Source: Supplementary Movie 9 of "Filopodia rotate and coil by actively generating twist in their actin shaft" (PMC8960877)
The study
The authors use confocal microscopy and optical tweezers to follow filopodia, thin actin-rich protrusions of the cell surface, in several cultured cell types on glass or in collagen I gels. They track the shape and position of filopodia in 3D, measure the forces they exert, and model the actin inside them.

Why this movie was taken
It is an example of the behaviour over time of one filopodium of an MCF7 human breast cancer cell. The cell transiently expresses EGFP Lifeact-7 (cyan), which marks filamentous actin. No silencing or drug treatment is mentioned. There is one panel and no printed clock. The movie covers 160 s in 40 frames, so about 4 s per frame (calculated, not stated). Scale bar 5 µm. Unsure: the main text cites this movie for filopodia pulled from cells on glass and held by an optical trap, but the movie caption mentions no bead or trap, so whether the tip is free or held is not clear.

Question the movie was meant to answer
Do the shape, length and position of the filopodium change over a few minutes, and if so, how?

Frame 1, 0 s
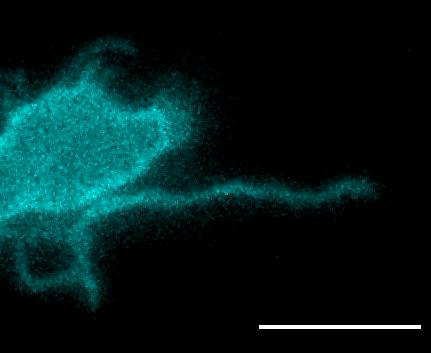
This MCF7 cell has sent out a filopodium, a membrane tube around a core of actin filaments, and Lifeact shows F-actin along its whole length. In filopodia generally, formins and other factors add actin at the tip, fascin and similar proteins bundle the filaments, and retrograde flow with myosin activity at the base draws the core back toward the cell. Length depends on the balance between assembly and this rearward pull, while membrane tension compresses the shaft. Twisting of the core by motors could also bend or rotate it. The movie asks whether such internal forces change the filopodium's shape, length and position within minutes.

At the start the filopodium is already extended, reaching roughly 8–9 µm from its root at the cell margin. It is not straight: the shaft undulates gently, with bends about 4 µm apart, so it is probably not under strong tension along its length. Buckling or a shallow coil seen in projection would both fit, and one frame cannot separate them. The actin signal is strongest at the cell edge, consistent with a dense cortex, and weaker along the thin shaft. Other actin-rich protrusions nearby are hooked or looped, so bending is not unique to this filopodium. Whether its tip is free or held cannot be seen.

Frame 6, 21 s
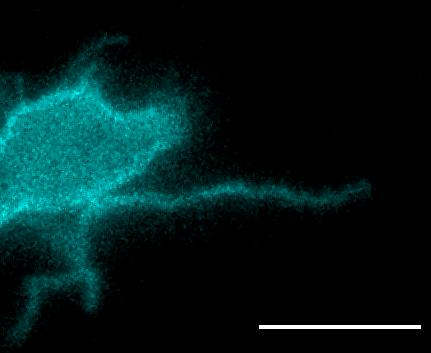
The fastest movement is in the neighbouring branched protrusion, while the long filopodium mostly keeps its shape and length. The outer part of the branch, about 1.5–2 µm long, first curls back toward the cell body. It points sideways away from its parent shaft by 4 s, looks blurred and forked at 8 s, and points away from the cell by 12 s, then changes little. The earlier "loop" was therefore an unattached, bent branch. Growth alone would not swing it through more than 90° in about 12 s, although its end leaves the imaged area during the swing, so some change in length cannot be excluded. Rotation of a bent actin core could produce this in projection, but so could passive pivoting of a free end or flexing at the elbow.

The long filopodium's tip stays in nearly the same place, so assembly and rearward pull may be roughly balanced, or the tip may be held. Its outer bend has perhaps deepened and shifted slightly tipward, which hints at slow reshaping of the shaft, though the change is small.

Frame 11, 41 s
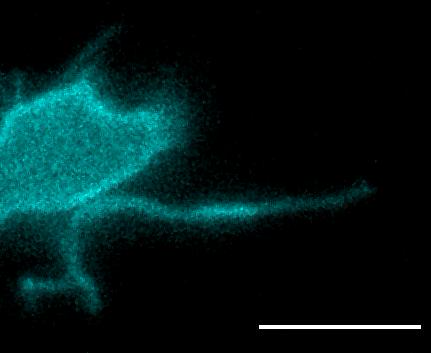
The long filopodium now reverses its bend while keeping its length. Its mid-shaft, bowed toward the cell's overhanging lobe at 21 s, flattens by about 29–33 s and then bows the other way by 41 s, a shift of roughly 0.7 µm. The outer trough disappears, yet the tip barely moves, so growth or retraction alone cannot explain the change. A bent or coiled shaft turning about its long axis would look this way, passing through an apparently straight stage when the bend points along the viewing axis. Planar buckling that relaxes and re-forms on the opposite side would also fit.

Lifeact signal strengthens along about 2 µm of mid-shaft from 33 s, either because F-actin thickens there or because that stretch comes into focus.

The branch's outer arm shortens to a bright spot at its elbow, probably by tilting out of plane, though retraction is possible. The protrusion on the opposite side of the cell loses its hook by 41 s, so reshaping is shared among neighbours.

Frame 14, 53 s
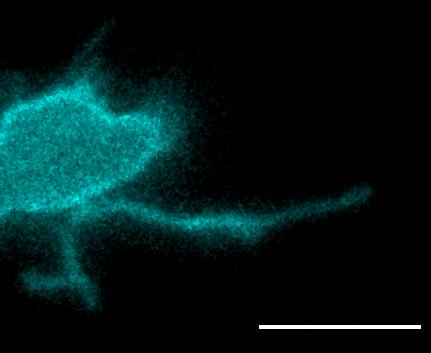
The filopodium keeps bending in the direction it took after its reversal, with no net change in length. Its mid-shaft moves a further 0.3 µm or so away from the cell's lobe, while its tip stays within about 0.1–0.2 µm of its earlier position. The bow therefore deepens between two nearly fixed ends, as expected from either a turning, bent core or growing compressive buckling. The steady drift argues against simple random jitter.

The Lifeact-rich stretch extends toward the root and becomes less uniform. Beside its outer end, a faint haze at 49 s becomes a short spur by 53 s, on the outside of the bend. This could be a small side branch, a local membrane bulge containing F-actin, or part of a tight bend or coil seen in projection. One frame of a clear spur cannot decide.

The neighbouring branch keeps its layout, but its bright elbow spot becomes diffuse, which fits a shift in depth better than retraction.

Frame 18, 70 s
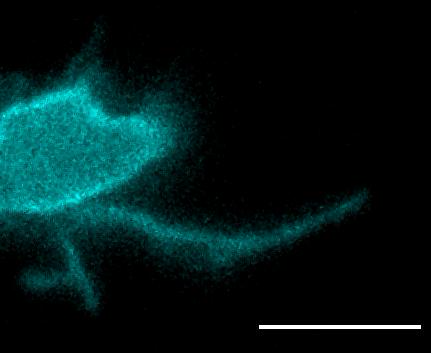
The filopodium bows further in the same direction, mostly after 62 s, as its mid-shaft shifts another 0.5–0.7 µm away from the cell's lobe. Its tip moves only about 0.15 µm, and the visible path between root and tip lengthens only slightly, by roughly 0.2 µm. So little extra length is needed to deepen a bow this shallow. Actin assembly could add that much and feed a buckle, but a bent core turning into the viewing plane would also reveal length previously hidden in depth. The single smooth arc suits both.

The spur on the outer side persists, so it was not noise. It becomes a broad haze and drifts rootward by about 1 µm, at roughly 60 nm/s. Retrograde flow could carry a side branch or membrane bulge this way, while a turning, out-of-focus coil would also shift its apparent position.

The Lifeact-rich stretch evens out and broadens, suggesting that focus explained part of its brightness, though actin redistribution remains possible. The opposite protrusion's tip swings about 0.4 µm, while the branch stays in place.

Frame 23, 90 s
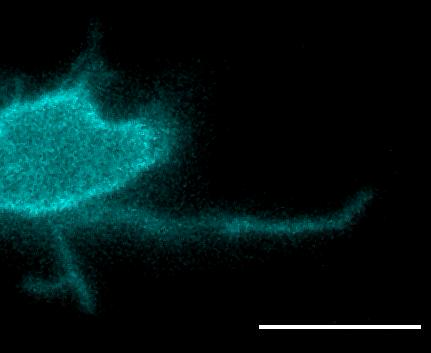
The filopodium's bow peaks and its bend then travels toward the tip, faster than its earlier reshaping. The mid-shaft bows about another 0.25 µm and reaches its greatest depth at 74–78 s. The sharpest bend then runs about 3 µm outward, mostly between 78 and 86 s, and tightens into an elbow some 1.3 µm from the tip. Behind it the mid-shaft springs back about 0.8 µm toward the cell's lobe and flattens, roughly half of this within 4 s. The tip shifts only about 0.15 µm and the visible path length shows no lasting change, so the shaft is redistributing curvature without clear net growth or retraction.

A bend running tipward opposes the usual direction of retrograde flow, so simple rearward transport of a kink does not explain it. A twisted, coiled core turning about its axis could send such a wave outward in projection; a buckle sliding along the shaft remains possible. The sudden release after slow bowing would also fit an elastic shaft relaxing from a loaded shape.

The inner shaft becomes broad and dim while the outer part stays sharp, suggesting that the shaft lies at different depths. The spur fades after 74 s, which makes a stable side branch less likely.

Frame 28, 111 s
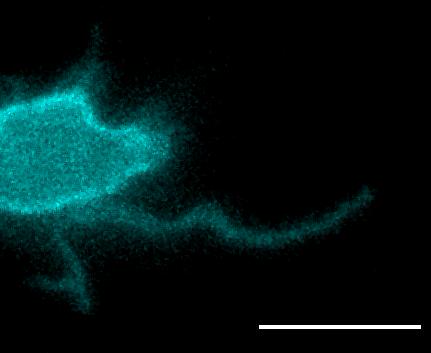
The filopodium now crumples locally between two nearly fixed ends, changing from a single bow into a tighter wave. A bump toward the cell's lobe appears at mid-shaft by 94 s and stays at nearly the same distance from the root while rising about 0.2–0.3 µm. Beyond it, the trough deepens by about 0.3 µm and drifts rootward by roughly 0.6–0.8 µm, so the wave from bump to trough reaches about 0.6 µm in height. The elbow near the tip opens into a smooth arc, yet the tip moves less than about 0.15 µm and the visible path gains only about 0.3 µm.

The tipward-moving bend therefore did not continue: curvature has shifted back toward the cell, which weakens steady rotation of a rigid coil as the whole explanation. Compressive buckling fits the growing, nearly stationary bump. Torsion in the actin core may also contribute, since twist stored in a restrained rod can turn into a local coil, which would look like this in projection. The trough's drift, about 30–40 nm/s, could reflect retrograde flow, but this movie does not track actin flow itself.

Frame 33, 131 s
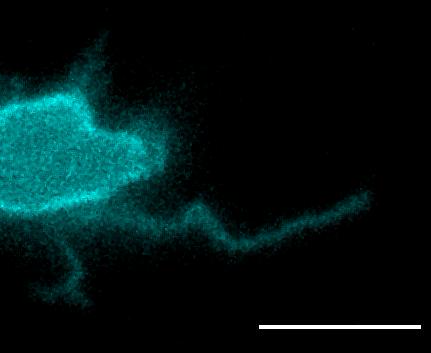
The filopodium concentrates its bending into a compact zigzag near mid-shaft while its outer 4 µm straightens. The bump toward the cell's lobe sharpens and creeps rootward by roughly 0.3–0.4 µm, and the trough beyond it tightens into a corner and drifts about 0.8 µm the same way (near 40 nm/s). The two bends therefore crowd together, yet the tip moves only about 0.15 µm and the visible path length barely changes.

The gradual rootward drift of both bends fits retrograde flow of the actin core better than before, but their unequal speeds show that the shape is not simply being carried back intact. Local compression or release of stored twist, coiling the softest stretch, could shorten the wave. The straight outer shaft probably carries little bending or is under slight pull against a resisting tip. Without depth information, a buckle and a coil remain indistinguishable.

The neighbouring branch also curves, and the opposite protrusion's tip leans about 0.3 µm sideways, so bending still occurs elsewhere on the cell.

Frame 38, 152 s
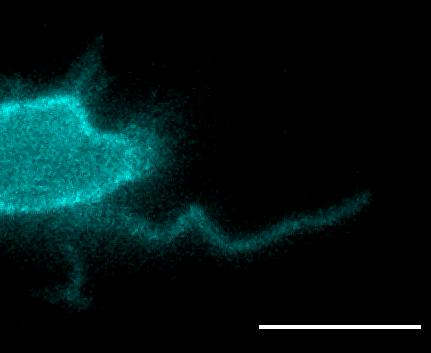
The filopodium nearly pauses: its mid-shaft zigzag holds its shape, and the rootward drift of its bends almost stops. Both corners move only about 0.1 µm in 21 s, whereas drift at the earlier 40 nm/s would have carried the outer one about 0.8 µm. Either retrograde flow slowed or, more likely, the bends were not simply riding on it, so the last note's support for flow is weakened. A buckle or coil that has reached mechanical balance, with bending stiffness and membrane tension offsetting compression or twist, could stay put like this.

Subtler bending continues on either side. The inner trough becomes clearer and perhaps 0.2 µm deeper, partly because that stretch comes into focus, while the straight outer shaft gains a faint undulation. The tip stays within about 0.1 µm, so there is still no clear net growth or retraction.

The cell lobe's dense actin margin recedes by roughly 0.3–0.4 µm and its edge blurs, through mild retraction or a change in height.

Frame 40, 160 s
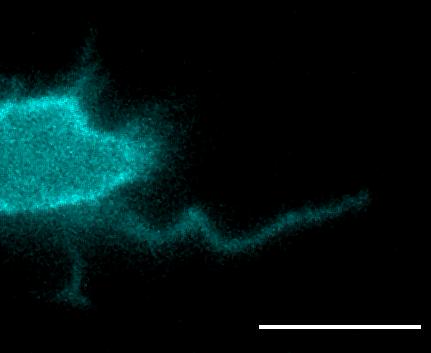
The filopodium keeps its mid-shaft zigzag, but the outer shaft is no longer straight: the faint undulation seen at 152 s sharpens into a shallow bend toward the cell's lobe, about 2.5 µm from the tip. The bump stays in place, the trough beyond it shifts rootward by at most about 0.2 µm, and the tip hardly moves. The pause was therefore only partial, and a taut outer shaft now looks less likely; compression or twist probably still reaches it.

The opposite protrusion's tip swings about 0.3 µm and its shaft kinks, while the lobe's margin recedes no further.

Over 160 s, this filopodium changes shape far more than tip position, with no clear net growth or retraction. Actin turnover could continue in balance. Bend reversal and travelling curvature suit twisting of the core, while crumpling between nearly fixed ends suits buckling; both may act together, but this single view cannot prove rotation.

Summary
This MCF7 filopodium is a membrane tube around an F-actin core, labelled by Lifeact. In filopodia generally, tip assembly, retrograde flow, myosin activity and membrane tension set length and load the core; motors may also twist it. Here the roughly 9 µm shaft reshaped continuously. It began gently wavy, reversed its bow by 41 s and deepened it to a maximum at 74–78 s. The bow then sprang back as the bend moved tipward, mostly at 78–86 s, forming an elbow near the tip by 90 s. Curvature returned to mid-shaft by 111 s and tightened into a compact zigzag by 131 s, which nearly paused at 152 s. By 160 s the outer shaft had bent again.

The tip crept only about 0.3–0.4 µm in total, about equally toward the cell and sideways in the direction of the later bow. Neighbouring protrusions also swung and bent, so the behaviour is shared. Compression, stored twist, or both could explain it; the movie shows neither force nor actin flow.

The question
The movie answers partly. Shape clearly changes: compare the wavy shaft at 0 s, opposite bow at 41–78 s, elbow at 90 s and zigzag at 131–160 s. Mid-shaft position shifts by nearly 2 µm at its extreme, whereas the tip stays nearly in place. Length is less certain. The visible path may gain about 0.5 µm while the root-to-tip distance shrinks slightly, but depth could hide length and the root blurs after 90 s. There is no clear net growth or retraction. How it moves remains open: reversal and the tipward bend suit twisting, and the zigzag suits buckling or local coiling. The authors' caption calls this a coiling filopodium, but one view cannot prove rotation or show whether the tip is held. Lifeact in the mid-shaft rises by about a half around 49–62 s and ends about 40% below its start while the cell body stays steady, so the shaft changes depth, F-actin content, or both.

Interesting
First, the branched protrusion's side arm shortens from about 1.5 µm at 41 s to a stub at 160 s. The arm may be retracting or merging into its parent shaft, though tilting is possible (low to moderate confidence). A membrane dye with fast z-stacks would separate these.

Second, the opposite protrusion loses its hook by 41 s, stands more upright at 90 s, leans back toward the lobe at 131 s and reverses by 160 s. It may be sweeping around its base, or pivoting passively (moderate confidence in the swings, low in the cause). Tracking its 3D tip path with myosin inhibited or silenced would test motor involvement.

Third, the cell's lobe recedes about 1 µm over the movie while the filopodium's tip stays nearly still and its shaft crumples. Cortical contraction may affect loading at the root, but focus or height change could contribute (low confidence in a link). Imaging myosin II and cell height, then locally relaxing the cortex, would test this.

